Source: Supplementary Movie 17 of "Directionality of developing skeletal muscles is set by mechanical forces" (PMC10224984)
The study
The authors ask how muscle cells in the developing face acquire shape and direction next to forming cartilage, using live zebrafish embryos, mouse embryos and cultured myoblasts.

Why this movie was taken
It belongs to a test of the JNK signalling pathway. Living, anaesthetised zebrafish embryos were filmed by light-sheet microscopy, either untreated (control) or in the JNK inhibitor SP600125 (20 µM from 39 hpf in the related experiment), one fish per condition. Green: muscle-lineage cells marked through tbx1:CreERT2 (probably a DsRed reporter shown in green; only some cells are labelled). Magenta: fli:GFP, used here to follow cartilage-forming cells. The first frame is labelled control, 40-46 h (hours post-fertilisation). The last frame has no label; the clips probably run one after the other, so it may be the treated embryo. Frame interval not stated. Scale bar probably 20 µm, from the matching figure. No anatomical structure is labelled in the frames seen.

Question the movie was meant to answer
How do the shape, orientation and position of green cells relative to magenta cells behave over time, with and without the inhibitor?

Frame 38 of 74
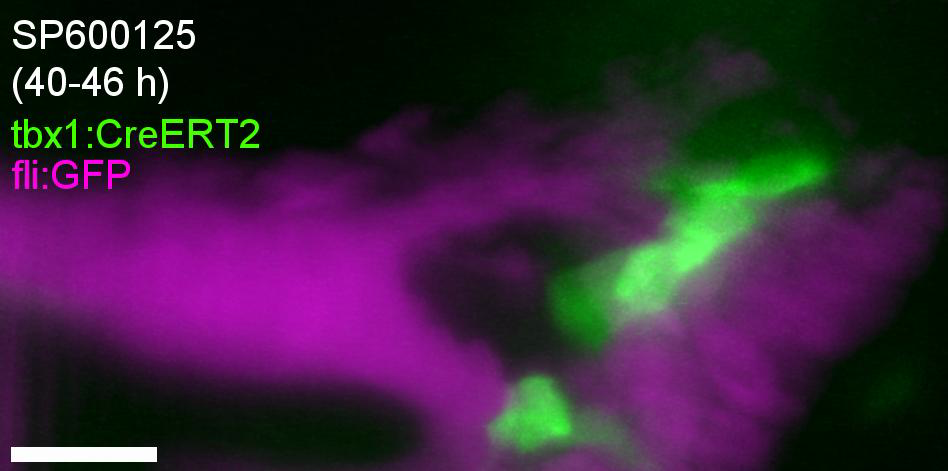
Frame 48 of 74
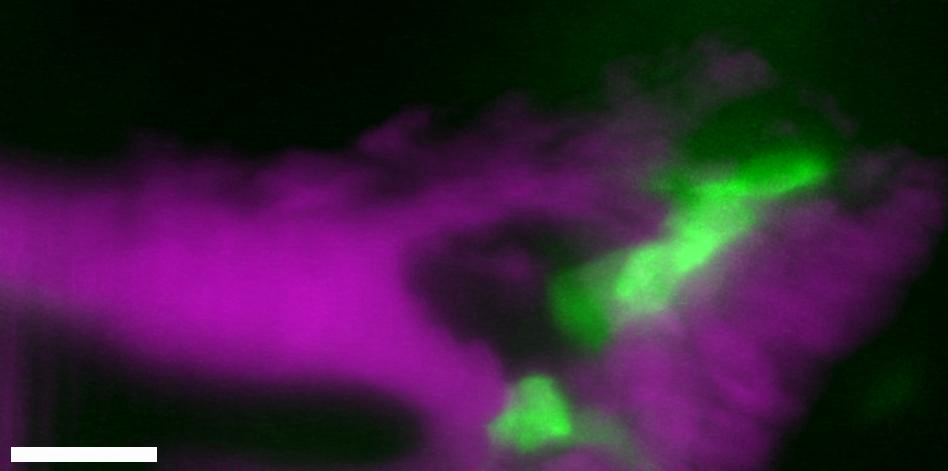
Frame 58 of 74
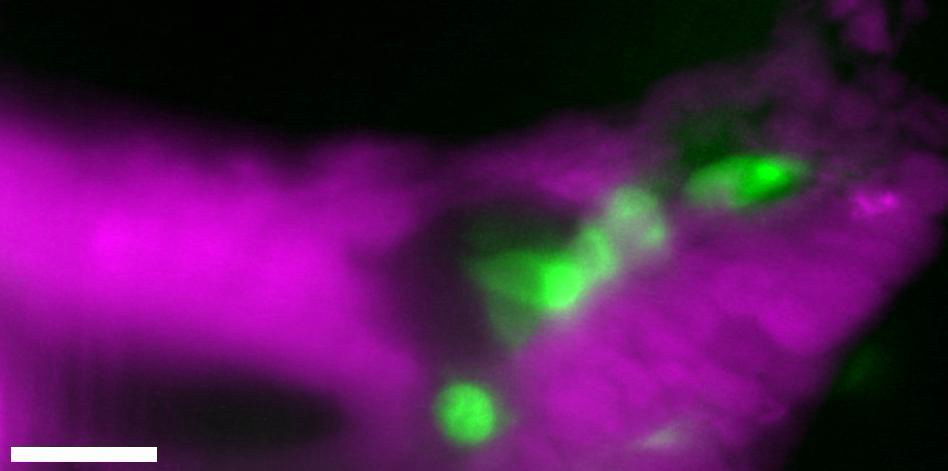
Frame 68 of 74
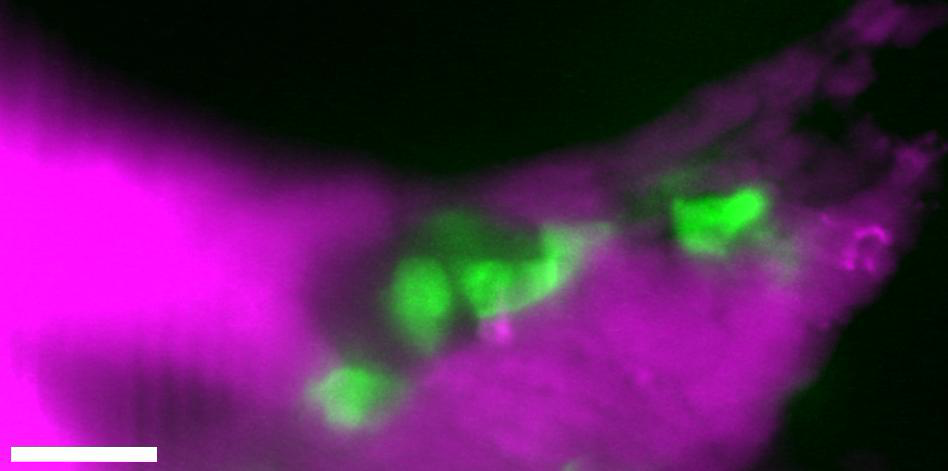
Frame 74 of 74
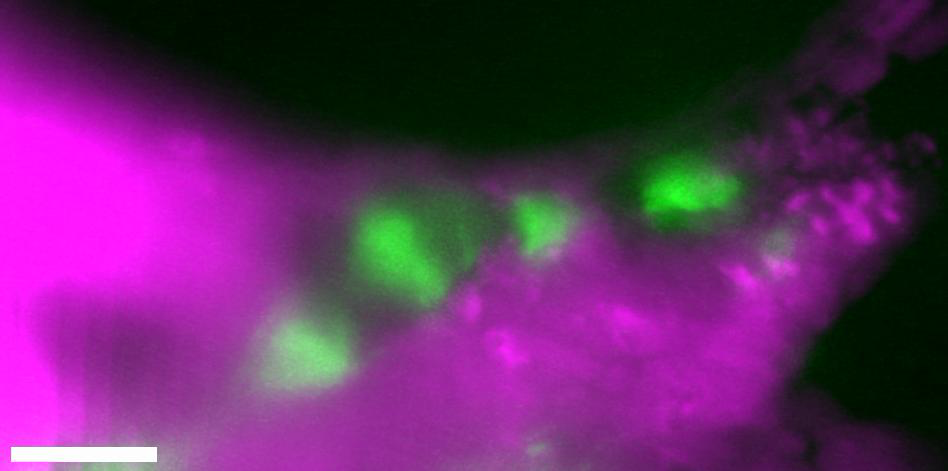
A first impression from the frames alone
A treated cell stays spherical for about 2.5 h, then respreads without visible daughters. Seen: the angular cell becomes a compact sphere by frame 55, stays round through frame 65 and is angular and spread by frame 67, with no daughters. A control cell near the pocket rounds only around frames 20-22. At about a quarter of an hour per frame (derived from the 40-46 h label) this is roughly 2.5 h against 0.5 h. Known: SP600125 is reported to arrest fish cells in prometaphase, at a higher dose. Inference: this may be a stalled mitosis followed by exit without division (slippage), so some 'lost shape' could be a cell-cycle effect and not lost JNK polarity. Reversible loss of adhesion would look the same.

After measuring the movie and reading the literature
A drug-treated muscle-lineage cell stays round for hours
In the one zebrafish embryo filmed with the drug SP600125, one muscle-lineage cell became a ball for about two and a half hours and then spread again, whereas two dividing cells in the paper's undrugged films were round for only 10-15 minutes; whether the drug stalled a division was not tested.

What decides this finding could not be tested: there is no chromatin marker, no 3D daughter count and no vehicle or genetic control, and the file shows one rounded cell in one treated fish. The only proxy for mitosis available, a dark chromosome plate in the green signal, came out uninformative.

The rounding itself is real. An angular tbx1-lineage cell beside the unlabelled pocket becomes a sphere at frame 55, stays so through 65 and is spread again at 67. Circularity goes from 0.60-0.77 to 0.88-0.92 for 11 frames and then to 0.76. At 15 minutes per frame this is about 2.5-2.75 hours, with no repeated or spliced frames.

Normal division in this lineage is brief. In Movie 14, taken every 5 minutes without the drug, two of two timed divisions (one control, one sox9-perturbed) stay round about 10-15 minutes before two daughters appear. These embryos are older. In the control half of the present movie, one cell is a ball in a single frame and is followed by two adjoining bodies. The reader's own control cell is round for one frame at a strict cut and three at a looser one, so inside this movie the contrast may be as small as fourfold.

'Without daughters' is not established. From frame 66 the body has two or three parts of different brightness. One may be a dim companion present from frame 48; the others could be one spread cell or two daughters. Total signal is roughly kept, but that sum includes the companion and clipped pixels and does not count cells.

The leading explanation is mitosis prolonged by the drug, about 50%. SP600125 at this dose arrests HeLa cells in mitosis and at a higher dose arrests fish cells in prometaphase. Slippage and late division fit equally. The main rival is reversible loss of adhesion or polarity: a neighbouring treated cell also compacts, though not into a sphere, and treated C2C12 cells are round in Fig. 7b.

The paper prints this round cell in Fig. 7i at 43 and 44 h without comment; its text reads the movie as failed polarisation, one fish per condition. The Supplementary Information PDF was not opened. Mitotic arrest by this inhibitor is known, so what is new is one possible instance in a living fish face. Its use is as a caution: one cell cannot explain the muscle phenotype, but a histone marker, a vehicle control and a genetic JNK block would show whether drug-stalled division contributes.

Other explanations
1) Reversible loss of adhesion or polarity without mitosis (about 33%). For: far-right treated cell shortens and compacts at frames 57-65; treated C2C12 cells are round in Fig. 7b. Against: that neighbour never becomes a smooth sphere; this cell rounds between 54 and 55 and respreads between 65 and 67. 
2) Behaviour or stress of an unattached tbx1-lineage cell, not due to the drug's JNK or mitotic action: imaging, toxicity, non-muscle identity (about 13%). For: n=1, control untreated rather than vehicle; bright magenta fragments, possibly debris, accumulate in the treated tissue. Against: two control cells that rounded did so for 1-3 frames. 
3) Dying cell (about 2%). Against: respreads, no green fragments, signal kept. 
4) Artefact of projection, swapped cell or slab choice (about 2%). Against: gap-free track; roundness already present in frames 56-59 where clipping is 0-4% of core pixels. Manual slab choice could hide a daughter.

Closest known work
PMC5123282 (opened), nearest: 20 uM SP600125 in HeLa gives G2/M arrest with retained phospho-H3, abnormal spindles, endoreduplication. Same drug and dose; fixed cultured cells at 48 h. PMC7838586 (opened at matched passages): fish fin cells arrested in prometaphase and tetraploid; 100 uM, culture and kidney, 22-48 h. PMC4742541 and PMC5239503 (abstracts only): SP600125 lowers cell numbers or proliferation in zebrafish neuromasts. PMC10224984 (source). What is left as new: one live cell in a zebrafish face, round for 2.5 h within hours of 20 uM drug and then respreading. No paper timing this was found in title/abstract searches.

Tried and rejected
Dark-plate test (residual from a smooth dome; difference of Gaussians): shows a plate-like bar in Movie 14 frame 44 but overlaps or is exceeded by spread-cell texture in the treated cell, so it failed as evidence. Summed fluorescence: cannot tell one from two cells. Fixed thresholds merged the dim companion; half-maximum outlines used instead. The control rounding at 20-22 was not used as a mitosis clock because its outcome is unclear and its length depends on the cut. Movies 9, 12, 16 gave no tracked comparator.

